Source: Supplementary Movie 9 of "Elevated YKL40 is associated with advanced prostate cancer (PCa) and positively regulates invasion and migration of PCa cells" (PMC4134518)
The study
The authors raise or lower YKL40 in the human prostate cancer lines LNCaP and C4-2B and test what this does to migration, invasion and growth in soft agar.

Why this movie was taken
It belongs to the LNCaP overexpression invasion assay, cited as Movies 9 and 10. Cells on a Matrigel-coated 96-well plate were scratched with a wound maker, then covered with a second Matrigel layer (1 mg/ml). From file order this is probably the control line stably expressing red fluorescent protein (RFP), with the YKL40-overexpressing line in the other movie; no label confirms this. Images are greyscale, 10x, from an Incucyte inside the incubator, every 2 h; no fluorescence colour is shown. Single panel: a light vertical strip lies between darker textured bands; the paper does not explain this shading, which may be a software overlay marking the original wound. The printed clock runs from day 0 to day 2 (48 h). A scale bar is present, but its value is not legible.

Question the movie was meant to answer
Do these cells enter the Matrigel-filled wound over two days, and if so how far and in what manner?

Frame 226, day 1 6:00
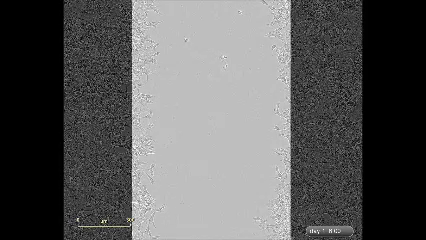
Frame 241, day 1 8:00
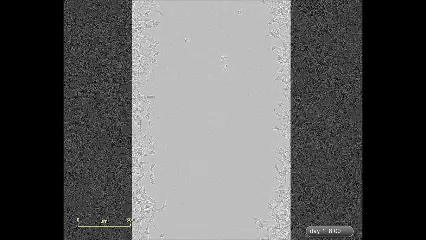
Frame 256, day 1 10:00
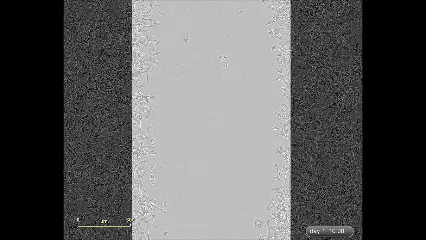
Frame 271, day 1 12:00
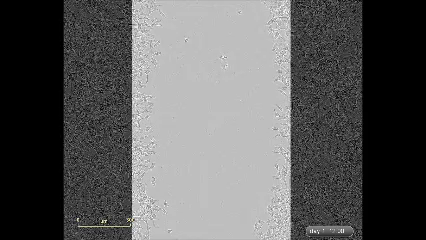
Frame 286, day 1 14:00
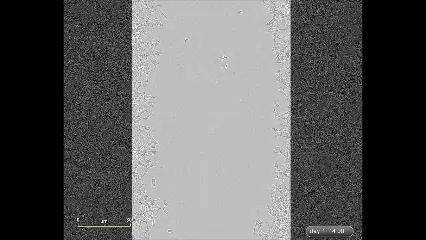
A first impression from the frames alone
One detached cell crosses cell-free Matrigel on a nearly straight stop-and-go path away from the sheet. Seen: a small body touches the bottom left fringe at 30 h and is clear of it at 32 h. It then moves outward in seven of eight two-hour intervals and covers about a sixth of the wound width by 48 h. Its only clear pause is at 36-38 h. It is compact at 44 h and elongated again at 46 h. The path runs away from the margin with a slight steady drift toward the upper part of the field and no visible reversal, while stray clumps and specks stay still. Inference: such persistence without neighbours is unlike the edge tufts, which extend and recoil. The cell could be a rarer invasive state, could be repelled by its neighbours, or could follow a gradient or a track in the gel. This matters for the assay because an average wound-closure score would hide it.

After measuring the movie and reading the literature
A lone prostate cancer cell crawls straight outward
In a control prostate-cancer invasion assay, one small cell crawls almost straight into the empty gap for 16 hours, but moving lone cells appear in all six movies examined and take varied directions, so this looks like the straightest example of ordinary crawling.

What cannot be tested comes first. No cell was recovered, no matrix was imaged, and frames are two hours apart, so the cause of this run is unknown. The long straight outward run is one cell in one movie.

The motion itself is real. From 32 to 48 h a small body travels 26.6 px net on a 28.0 px path, a straightness of 0.95, and covers about one sixth of the wound. It moves outward in seven of eight intervals and pauses once. Debris stays still: drift is about 0.1 px or less and jitter 0.2 px or less. Its shape alternates between compact and elongated, as a crawling cell's would. A body already lies on the bottom border of the picture at 24-28 h, so the cell may have come from outside the field and not from the visible fringe.

Two checks count against a special state. First, its speed is not exceptional over short times. It moves outward about ten times faster than the mean left front, but attached tips reach over 2 px/h across six hours, faster than its 1.54 px/h. Only over 16 hours does it outpace every edge band (at most 1.19 px/h). Second, lone moving bodies are not rare. A strict detector had missed them in three movies; a relaxed one, with inspection by eye, finds at least one in each of the five other movies. They go outward, along the sheet or, in Movie 12, back toward it. The best match, in Movie 10, leaves an island and turns, with straightness 0.71 over 18 h. None repeats the full straight outward run, and the counts cannot say anything about YKL40.

The simplest explanation is persistent crawling, with this cell the straightest of a varied set and chosen for that reason. Random headings almost never give this path (p about 3e-5, a check, uncorrected for selection), but a persistence time near 15 h does so in 15% of tracks. Persistence in these cells was not measured. Repulsion from the sheet could have set the direction; no collision is seen.

The paper reports bulk wound density. Figure 7A matches this field to the RFP control and shows the cell beyond the drawn front, unmarked. Outward runs of single prostate cancer cells are published for PC-3, and individual cells under Matrigel overlays have been described. The point that wound scores hide single cells was also made before. What remains is one LNCaP example of a known behaviour.

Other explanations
1) Contact repulsion setting the initial heading (about 25%, can combine with the main explanation). For: path points away from the sheet; shown in PC-3 cells (PMC4058079). Against: no collision is resolved here; in Movie 12 a lone body moves back toward its sheet and in Movie 11 along it. 2) Rare more-invasive state (about 4%). For: longest run. Against: lone movers in 6 of 6 movies, and attached tips reach similar speed over 6 h. Needs recovery and retest of the cell: cannot be run. 3) Track, groove or gradient (about 8%). For: straightness. Against: no track visible at this resolution; other lone cells take different directions. Needs matrix imaging: cannot be run. 4) Passive drift, gel flow or debris (about 3%). Against: static clumps, pause, shape changes. 5) Different objects linked across gaps (about 2%). Against: it is the only such body on the path; one fainter object appears at the border at 46 h.

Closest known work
Nearest: PMC4058079 (opened). PC-3 prostate cancer cells tracked individually for 24 h from a population edge migrate outward into free space; EphA2/EphA4 loss makes them meander at unchanged speed. Same: outward persistent single prostate cancer cells. Differs: PC-3 with HGF, no Matrigel overlay, population statistics. PMC2491634 (opened): Matrigel-overlaid wound, separates individual from collective motility; cells seem to move along the dish-gel interface; DLD-1 dispersal by LPA. PMC3275555 (opened): individual MDA-MB-231 cells tracked under a Matrigel overlay, often as chains, with protrusions into the gel; says the assay suits individual-cell invasion. PMC6305394 (opened): endpoint scratch scores hide individual and collective modes. PMC7996888 (opened): wound-edge pseudo-particles. PMC9084912 (opened): density-dependent persistence in breast lines. What is left as new: only an LNCaP example.

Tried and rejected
Stage drift, tracking jitter, random-heading walk and debris were rejected. My first claim that Movies 11, 12 and 15 lack lone movers was wrong: the strict detector missed short tracks. My claim that the cell is ten times faster than the edge was narrowed: true of the mean front, not of attached tips. The first front measurement returned zeros and was discarded. One drift patch was too featureless to register before 10 h and at 48 h. The right-bottom clump in Movie 9 stays beside the sheet and is not a second straight mover. Searches surfaced no report of LNCaP lone-cell persistence under Matrigel; the search was limited.

